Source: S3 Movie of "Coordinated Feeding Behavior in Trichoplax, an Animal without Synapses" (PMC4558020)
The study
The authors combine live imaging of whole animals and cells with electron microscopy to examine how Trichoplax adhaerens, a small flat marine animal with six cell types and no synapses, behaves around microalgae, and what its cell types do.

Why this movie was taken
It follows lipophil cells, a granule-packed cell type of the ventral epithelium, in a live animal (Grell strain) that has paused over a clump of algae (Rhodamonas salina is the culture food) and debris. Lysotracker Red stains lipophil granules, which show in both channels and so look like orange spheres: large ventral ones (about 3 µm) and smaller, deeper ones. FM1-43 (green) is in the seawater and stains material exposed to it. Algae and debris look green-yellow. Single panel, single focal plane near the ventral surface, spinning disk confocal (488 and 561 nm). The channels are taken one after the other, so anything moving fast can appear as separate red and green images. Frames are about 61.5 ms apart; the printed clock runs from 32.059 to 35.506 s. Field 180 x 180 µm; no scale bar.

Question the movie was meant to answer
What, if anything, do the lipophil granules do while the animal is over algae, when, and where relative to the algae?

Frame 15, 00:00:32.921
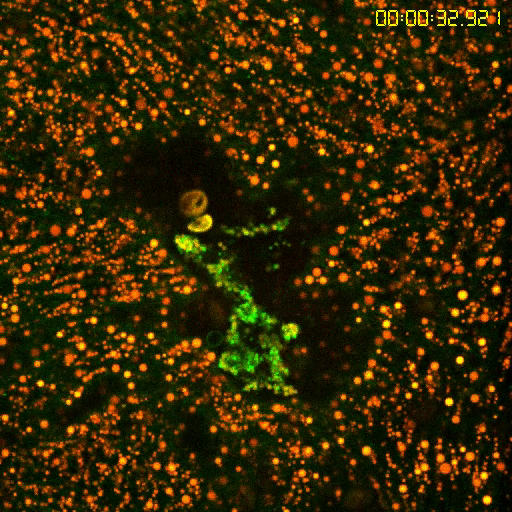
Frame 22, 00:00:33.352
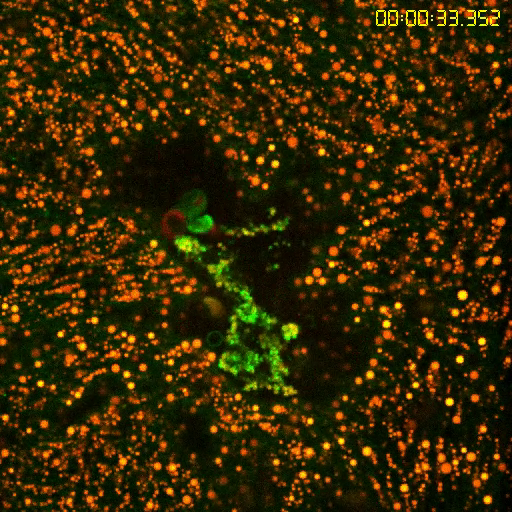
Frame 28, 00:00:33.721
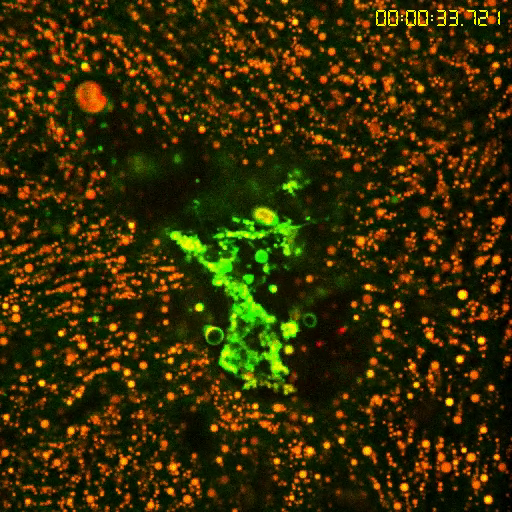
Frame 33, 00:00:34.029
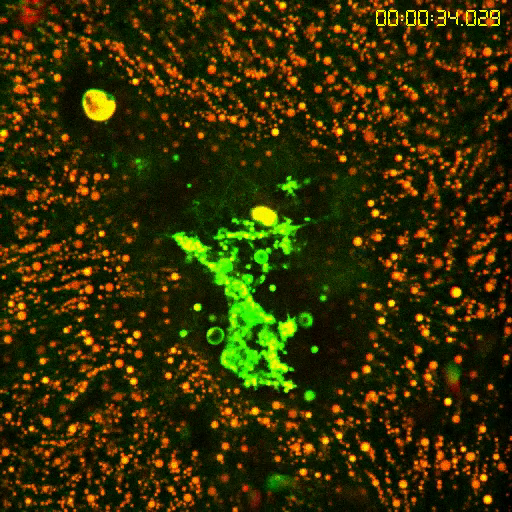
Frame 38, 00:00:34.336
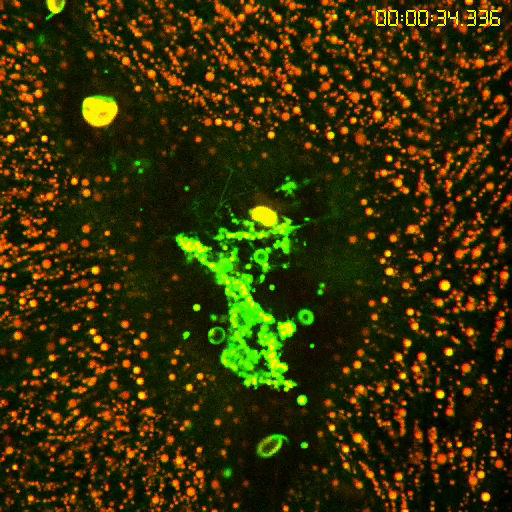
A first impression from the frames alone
A front of jerking granules crosses the ventral epithelium ahead of or together with discharge. Seen: spots visible only at 561 nm (moved between exposures) appear in sequence, near the jolted algae at frame 23, beside the upper debris at 25, beside its middle at 26, on the far flank at 28, and farther out at 29. FM1-43 gain on the debris follows the same order. By eye the front covers roughly 90 µm in about 0.37 s, or a few hundred µm/s. That is faster than small-molecule diffusion would spread over this distance. Near the food many of these granules then swap LysoTracker for FM1-43; the outer ones jerk but stay loaded. Inference: a mechanical or electrical/calcium signal may spread between cells without synapses, with a second local condition (food contact or chemistry) deciding which granules open. Fast contractions are known in Trichoplax epithelium, but a link to lipophil secretion would be notable. A passive pressure pulse from the first discharges could also explain it.

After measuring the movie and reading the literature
Secretion sweeps across Trichoplax's underside in 0.4 seconds
In one feeding event in one animal without synapses, secretion by lipophil cells beside a food clump began near two algae and moved along the clump at roughly 170 micrometres per second; what carried it, including darting algae, is untested.

What carried this sequence was not tested: there is no calcium or voltage signal, contraction was not blocked, the algae were free to move, and spots near moving algae were not excluded in a separate analysis. What follows is one event in one animal, with a coarse repeat in one other movie.

Trichoplax feeds by stopping over algae and releasing a large granule from nearby lipophil cells. The source paper reports that a few lipophils beside an alga fire first and many more follow over a wider area within about 1.5 s. It plots timing and distance to food separately.

The order is real here. The detector finds one event in 20 control frames, then 4 to 18 per frame. Of 33 strong spots, 19 lie within 15 um of food. They start 14-16 um from the two jolted algae at frame 23 and reach 77 um at frame 29. Timing follows distance from that start (rho 0.89) and not distance to food (0.18), at about 172 um/s. FM1-43 gain on the debris climbs in the same order in 8 of 8 bins beyond 6 um.

Several measurements weaken this. Only three of the 19 spots mark frames 27-29. Across all 33 spots timing also tracks distance to food (0.65). The left flank is loose (r2 0.63). Spread is slightly slower than linear, and square-root growth fits the right flank equally well. Debris dims before gaining dye, unexplained (all). In S4 disturbance spreads at 31 um per frame, but its foci were chosen afterwards and it mixes secretion, tissue motion and moving algae.

Two parts of the reader's account fail. Red spots near food are granules being extruded, turning green within a frame or two, as Fig 3 states; they do not precede discharge. The far granules that jerk but stay loaded fit a blurred body, probably an escaping alga, crossing that corner.

One thing was added: surrounding epithelium moves inward in 48 of 48 usable blocks, starting later farther away. That argues against a simple outward push, though a lifting centre could draw the sheet in; the paper reports lifting.

Moving algae remain a serious rival: the first pair moves one frame before the first strong spot, and a third leaves as its neighbours discharge. Passive flow, a chemical relay, and a contraction or electrical wave also remain. Diffusion is not excluded.

The nearest opened paper is the source itself; the time-versus-position order and its speed are what is left as new. Later papers call lipophil control a puzzle or image too slowly. The contraction-wave paper could not be opened.

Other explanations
1. Moving algae trigger or mimic the front (about 30%). For: the jolted pair move first; a third leaves at f24-25 beside spots that discharge then; a blurred body on the lower right at f27-33 passes near late right-flank spots as well as the outer cluster. Against: both flanks and eight debris bins change in order, and the alga that can be followed from the jolted pair travels up-left, away from the debris. Not excluded; the exclusion test was not run.
2. Passive pressure or flow from the first discharges (about 20%; may combine with others). For: the paper says the ventral surface over secreted granules lifts, perhaps displaced by discharged material; debris dims before it gains dye. Against: 48 of 48 blocks move inward, though lifting could draw the sheet in.
3. Diffusion of a released small molecule or acid. The reader's exclusion is too strong: exponents below 1 and equal linear and square-root fits on the right flank. Simple passive spread over 77 um in 0.43 s would need r2/4t of about 3,400 um2/s, high for an ordinary small molecule (inference); a step-by-step relay would not need this.
4. Electrical/calcium or contraction wave: not excluded, no direct evidence.
5. Channel-timing artefact: the colour split comes from sequential channels but marks real motion; 20 control frames gave one detection.

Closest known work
Nearest, opened: PMC4558020 (source). Same event and the same few-then-many spread within 1.5 s. Left as new: the ordered time-versus-position relation, its speed, the matching debris order and the graded inward motion.
PMC12013895 (opened at passages): lipophil release in feeding pockets, surrounding epithelium moves away from substrate, some animals contract during release; about 1 frame/s, so no front resolved.
PMC6737977 (opened at passages): calls lipophil regulation 'a puzzle'; proposes a peptide wave for ciliary arrest, and thinks gland and peptidergic cells unlikely to set precise lipophil targeting.
PMC10133484 (opened at passages): transmitters and feeding cycles; cites ultrafast contraction waves (Armon et al. 2018). Armon 2018 (PMC6217427) is outside the open collection, so its speeds were not compared; this is the main gap in the literature check.
PMC5612019 (search abstract only): peptides arrest cilia.

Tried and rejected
Looser red-only detectors: dropped, the first swamped by tissue motion after f27, the second giving about 170 false positives per control frame. Granule-loss tracking: 257 of 824 candidates lost in the first frame, later losses mixed with defocus; not used. A stricter detector run returned no output. First displacement-onset map: noise-triggered onsets and a mistracked block; replaced by noise-scaled thresholds. Outer granules as part of the front: rejected. Diffusion excluded by shape or speed: rejected. Whether tissue motion precedes discharge: not resolved.

